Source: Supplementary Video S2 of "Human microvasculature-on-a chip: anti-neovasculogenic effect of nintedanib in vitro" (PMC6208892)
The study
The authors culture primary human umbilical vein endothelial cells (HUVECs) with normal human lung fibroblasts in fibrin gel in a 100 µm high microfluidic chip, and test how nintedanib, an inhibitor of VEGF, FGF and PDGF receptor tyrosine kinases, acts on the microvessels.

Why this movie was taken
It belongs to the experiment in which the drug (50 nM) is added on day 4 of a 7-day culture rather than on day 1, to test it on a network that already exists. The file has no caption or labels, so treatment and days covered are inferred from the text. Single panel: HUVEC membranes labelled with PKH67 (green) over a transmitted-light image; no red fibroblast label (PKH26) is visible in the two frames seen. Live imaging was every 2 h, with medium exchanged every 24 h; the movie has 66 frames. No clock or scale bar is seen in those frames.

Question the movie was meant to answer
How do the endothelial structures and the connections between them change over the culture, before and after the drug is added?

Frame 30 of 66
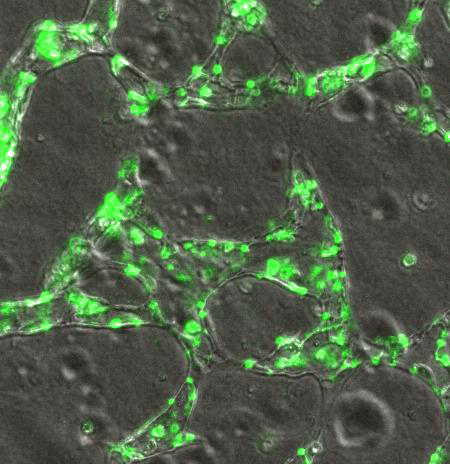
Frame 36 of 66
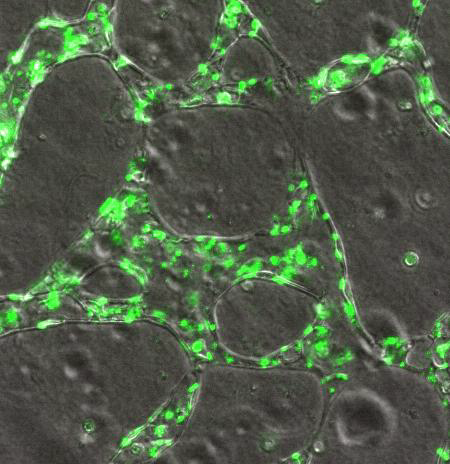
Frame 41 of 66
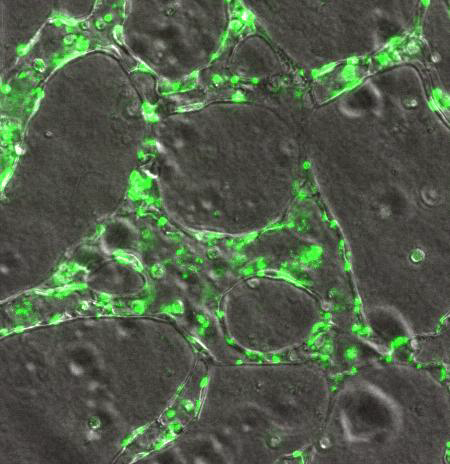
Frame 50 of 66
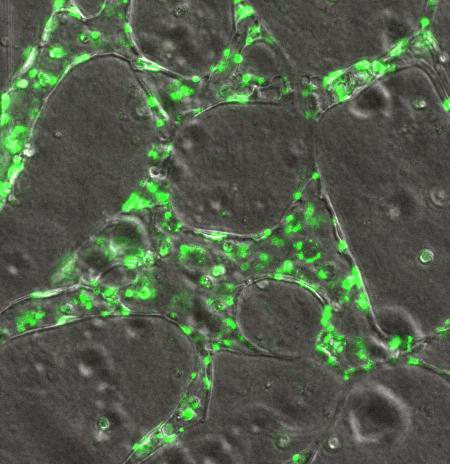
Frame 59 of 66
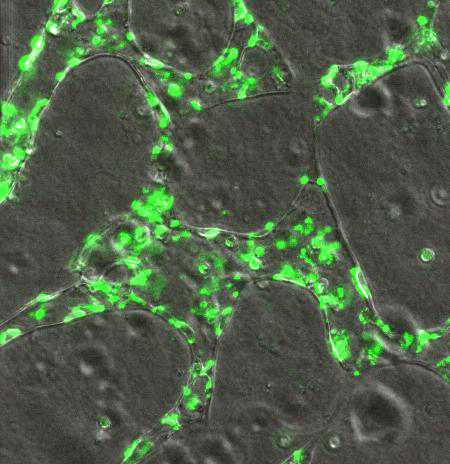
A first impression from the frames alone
Emptied links meet three fates: one snaps, one persists as a bare thread, one is refilled. Seen: the lower loop's floor loses almost all labelled bodies around frames 45-50 and is gone by frame 53. The neck above the central junction is emptied by about frames 28-30. A thin line, continuous with the taut right flank, can still be followed there in many later frames, about 70 h on, although it is a trace at the end. The left branch is nearly bare around frame 30, then carries labelled bodies again by frames 34-40. Inference: losing cells does not by itself decide whether a link survives. Load on the thread, anchorage to fibrin, a remaining cytoplasmic process or a matrix sleeve may decide it. Regressing capillaries in other systems can leave empty matrix sleeves, but no matrix marker is present here. The floor spanned two wide segments that could pull it apart, whereas the neck runs in line with the right flank.

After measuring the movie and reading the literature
Vessel links losing dye break, fade or refill
In one field of a chip-grown blood vessel network, four thin links lost their green endothelial label: one then broke, as the paper already shows, two faded to faint traces and one regained label, but whether the links were ever empty of cells, and why they differed, could not be tested.

Two tests that this finding needs cannot be run. There is no second cell marker to show that a link without green is empty, and no vehicle movie to separate drug from normal remodelling. What follows is descriptive, from five links in one field.

Four links lost all green label for a sustained time. One of four broke: the floor of the lower loop loses green between frames 38 and 48 and is gone at 52. At frames 44-47 its two walls remain without green, so it is unlabelled then, not shown to be cell-free. Two of four faded. The neck has no green at frames 27-50; a faint line continues the right flank. The lower-right link, missed by the first reader, is a bare moving thread until about frame 60 and nearly gone by 65. One of four refilled: the left branch is bare at 25-32, shows little green at 33-35, is bare again at 36-38, and regains label from both ends from 39-40, later than stated; by 63-66 label is falling again. A fifth, upper link broke while still carrying label, which speaks against emptying as a required step.

The claim that the neck lasted 70 h as a thread is not established. Its lower part exceeds clean gel to the last frame, but the floor site after breaking scores the same, so the negative control fails; its upper part is at gel level from frame 53.

Three of the four emptied links lost label at frames 25-27. If filming began on day 1, drug addition falls near frame 38 (inference from 2 h sampling). Fig. 8 shows the neck gap already without green before the drug line, though its panels do not fix the exact frame. The floor's label was falling at 35-39, at or before addition. Both separations came after it.

The best reading is ordinary pruning: bodies leave, a thin process probably remains, and contact is lost or re-entered. Migration and the nature of the strand are untested. Zebrafish pruning shows the same order, with lumens that break and reconnect, and retinal vessels retract into neighbours. In cornea, thinned vessels recover but empty sleeves do not. Uneven PKH67 label may account for part or all of the emptiness.

The paper marks the floor and upper link as lost connections in Fig. 8. What is left is one instance of refill and three links that lost label before the drug, both unremarked. Load, anchorage or a sleeve cannot be tested here. This is a small caution about attributing link loss to the drug, not a mechanism.

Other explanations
(a) Label artefact: unlabelled cells fill the bare links. FOR: two-walled floor without green; whole-field green fraction falls from 0.11 to 0.075. AGAINST: links also thin in transmitted light (floor gray SD 25-29 to 9.5; neck about 16-20 to 9). Not excluded; about 0.2 as the whole explanation.
(b) The late neck thread is a gel crease, fibrin strand or blurred edge. FOR: same amplitude as the broken floor site; splits into fine streaks. AGAINST: lies in the former neck, in line with the flank, and exceeds clean gel. About 0.5 for the late neck only.
(c) Empty basement-membrane sleeve. FOR: known in vivo. AGAINST: no marker here. About 0.1; not testable.
(d) Nintedanib decides fate. FOR: both separations follow drug addition. AGAINST: 3 of 4 emptied links (neck, branch, lower-right) lost green at 25-27, before day 4; floor label was already falling at 35-39, at or before addition. Not testable without vehicle.
(e) Pressure pulse at medium exchange breaks the floor. FOR: stage jumps at 13/14, 25/26, 37/38, 49/50; Methods describe a transient pressure difference; floor gone at 52. AGAINST: one event, already thinning at 48-49; other jumps (15/16, 28/29, 55/56) do not fit the 24 h schedule. About 0.15.

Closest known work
Nearest: PMC4401649 (opened), zebrafish pruning. Same: cord with two parallel lines, single extension, last contact lost; lumen may break and reconnect several times. Differs: in vivo, junction markers, lumen reconnection rather than label returning.
PMC6208892 (source, opened): breaking links reported; not refill or pre-drug emptying.
PMC4401640 (opened): retina and zebrafish regression by endothelial retraction, leaving collagen IV sleeves.
PMC6863948 (opened): cornea; partly regressed vessels recover, empty sleeves are not reused; cites tumour work reporting sleeve reuse.
PMC11767722 (opened): perfused HUVEC chip, pruning over weeks, no thread fates.
PMC3974837 and PMC3655287: found, not opened.
Left as new: one instance of label returning to a bare link, and three links losing label before the drug, in this chip.

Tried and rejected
Two versions of the line test were unusable: null boxes crossed structures, and in a check the intact floor was not detected. The third was inflated by one box; a check identified it as the gel box below the lower loop and removed it. The intact floor then gives 6-11 (100th percentile at 27-51), but the broken floor site still scores 96-100, so the negative control fails and the test cannot prove a thread. My first version said the neck was below the null 95th percentile; that came from the bad box and is withdrawn. It also counted the upper link among emptied links; a check contradicts this. Drift does not explain the changes. Field-wide green rise at frame 59 ignored as display or exposure. Searches for refilling threads or matrix tunnels in fibrin chips found no match. Physical scale not derived; figure panels could not be matched to frames by computation, as the figures are not in the sandbox.

